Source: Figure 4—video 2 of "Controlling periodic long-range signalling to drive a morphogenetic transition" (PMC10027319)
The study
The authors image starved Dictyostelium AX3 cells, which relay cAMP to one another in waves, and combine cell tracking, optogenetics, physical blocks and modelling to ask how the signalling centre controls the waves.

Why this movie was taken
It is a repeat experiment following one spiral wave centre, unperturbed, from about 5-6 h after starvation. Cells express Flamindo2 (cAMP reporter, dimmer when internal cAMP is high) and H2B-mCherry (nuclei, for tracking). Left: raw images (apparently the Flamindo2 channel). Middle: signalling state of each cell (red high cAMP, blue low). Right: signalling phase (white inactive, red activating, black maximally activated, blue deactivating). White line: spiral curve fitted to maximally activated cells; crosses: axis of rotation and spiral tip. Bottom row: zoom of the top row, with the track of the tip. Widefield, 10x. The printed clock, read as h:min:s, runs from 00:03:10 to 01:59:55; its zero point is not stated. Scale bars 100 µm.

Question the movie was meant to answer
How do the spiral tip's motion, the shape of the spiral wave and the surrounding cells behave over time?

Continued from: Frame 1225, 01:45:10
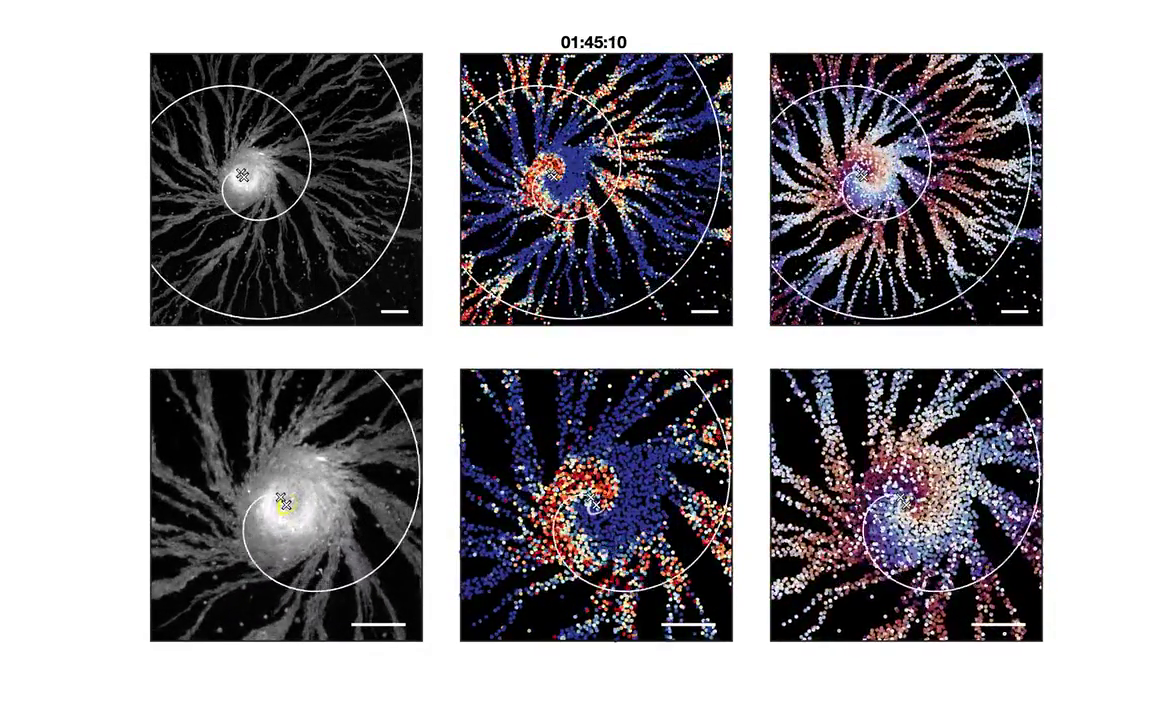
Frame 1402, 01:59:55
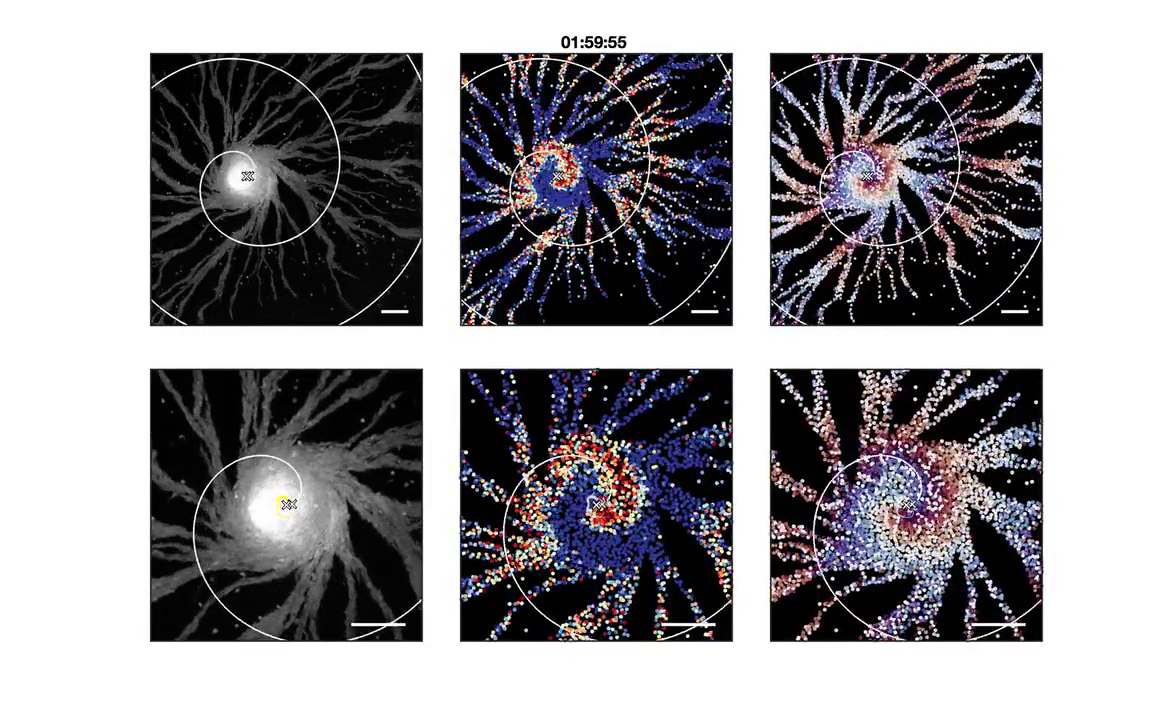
The aggregate keeps gathering cells while its pacemaking holds steady, so mound growth and rhythm now look largely uncoupled. The Flamindo2 signal in the centre is brighter and more compact, most likely from cells piling up, while the streams feeding it thin and the periphery empties further. One clockwise turn still takes about 3.5 min and the tip stays roughly 10 to 20 µm from the axis, so contraction has reached a plateau. Cells in the mound still switch between high and low cAMP, which again suggests that recovery time sets the rhythm.

The arm has almost stopped winding up: successive turns are about 360 µm apart, against 375 µm at 01:45:10, so the wave now holds near 100 to 105 µm/min. In the outer streams, high- and low-cAMP cells look more intermixed. Fewer cells per stream may weaken relay, though developmental loss of excitability could do the same. In other work, waves persist through mound formation (PMC6345914), but reports differ on whether they fade in slugs (PMC6345914) or continue (PMC6478855). Here they last to the end, as expected at this stage.

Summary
Starved Dictyostelium cells relay cAMP, switch off and recover. A broken wave can therefore circulate indefinitely without dedicated pacemaker cells, and each passing wave probably guides cells inward. At 00:03–00:07 the tip circled a wide core, 75 to about 115 µm from the axis, among dispersed cells, and the wave turned in about 5.9 min. Until about 00:26 the centre drifted roughly 110 µm through the cell sheet, then largely stayed put. The core shrank slowly at first, then dropped to about 65 µm between 00:24 and 00:26, before any streams formed. Cells lined up in files by 00:44:55 (4.4 min per turn), and at 01:03:40 streams fed a ring around a sparsely populated gap, with the tip at 35–45 µm (3.7 min). The ring closed at about 01:21 into a compact, mound-like aggregate. From 01:26 to 01:59:55 the tip stayed within 10 to 20 µm and turned in 3.4 to 3.5 min, while cells kept accumulating. The arm wound tighter until about 01:50.

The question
The movie answers the descriptive question clearly. The tip's orbit contracts and loses its meander (00:25:55, 01:03:40, 01:26:10). The spiral changes from one broad arm to a tightly wound one, with turns about 490 µm apart at 01:26:10, 375 µm at 01:45:10 and 360 µm at the end. Cells go from dispersed to files, ring, streams and aggregate. It only partly explains how these are linked. Early contraction precedes overt streaming, which suggests changing excitability or modest crowding. Later the tip and the ring's inner edge close in together, which fits feedback between signalling and movement. In the study's companion block movie, the tip was held at about 55–70 µm, yet the turn still shortened from 4.3 to 3.6 min between 00:45 and 01:55, so a closing core is not required for faster waves. One unperturbed spiral cannot establish cause.

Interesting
First, the period falls mainly because cells rest less. Up to 00:45 they stay high in cAMP for about 2 min per cycle while the period drops from 5.9 to 4.4 min. From about 01:04 it changes little (3.7 to 3.4–3.5 min), although the tip's radius falls to 10–20 µm, so the tip itself must travel more slowly. Recovery time probably sets this floor (moderate confidence). Paired optogenetic pulses could measure refractoriness at successive stages, and phosphodiesterase inhibition should shift the floor.

Second, the wave slows throughout aggregation, with outward speed near 270 µm/min at 00:44:55, 200 at 01:03:40, 145 at 01:26:10 and about 105 from 01:45. The later slowing occurs at a nearly constant period, so shorter recovery between waves cannot fully explain it. Its cause is not established. Cells in streams may lose cAMP into the gaps, or excitability may change with development. Cells of different ages could be confined in channels at fixed density and their wave speeds compared.

Third, meander drops and the centre's drift slows at about 00:24–00:26, well before cells leave a gap. An empty core acting as an obstacle therefore did not start this anchoring, although it may have stabilised the tip later (low confidence). A rise in excitability is a likelier trigger. Raising excitability early should then stop the wandering while cells are still dispersed.

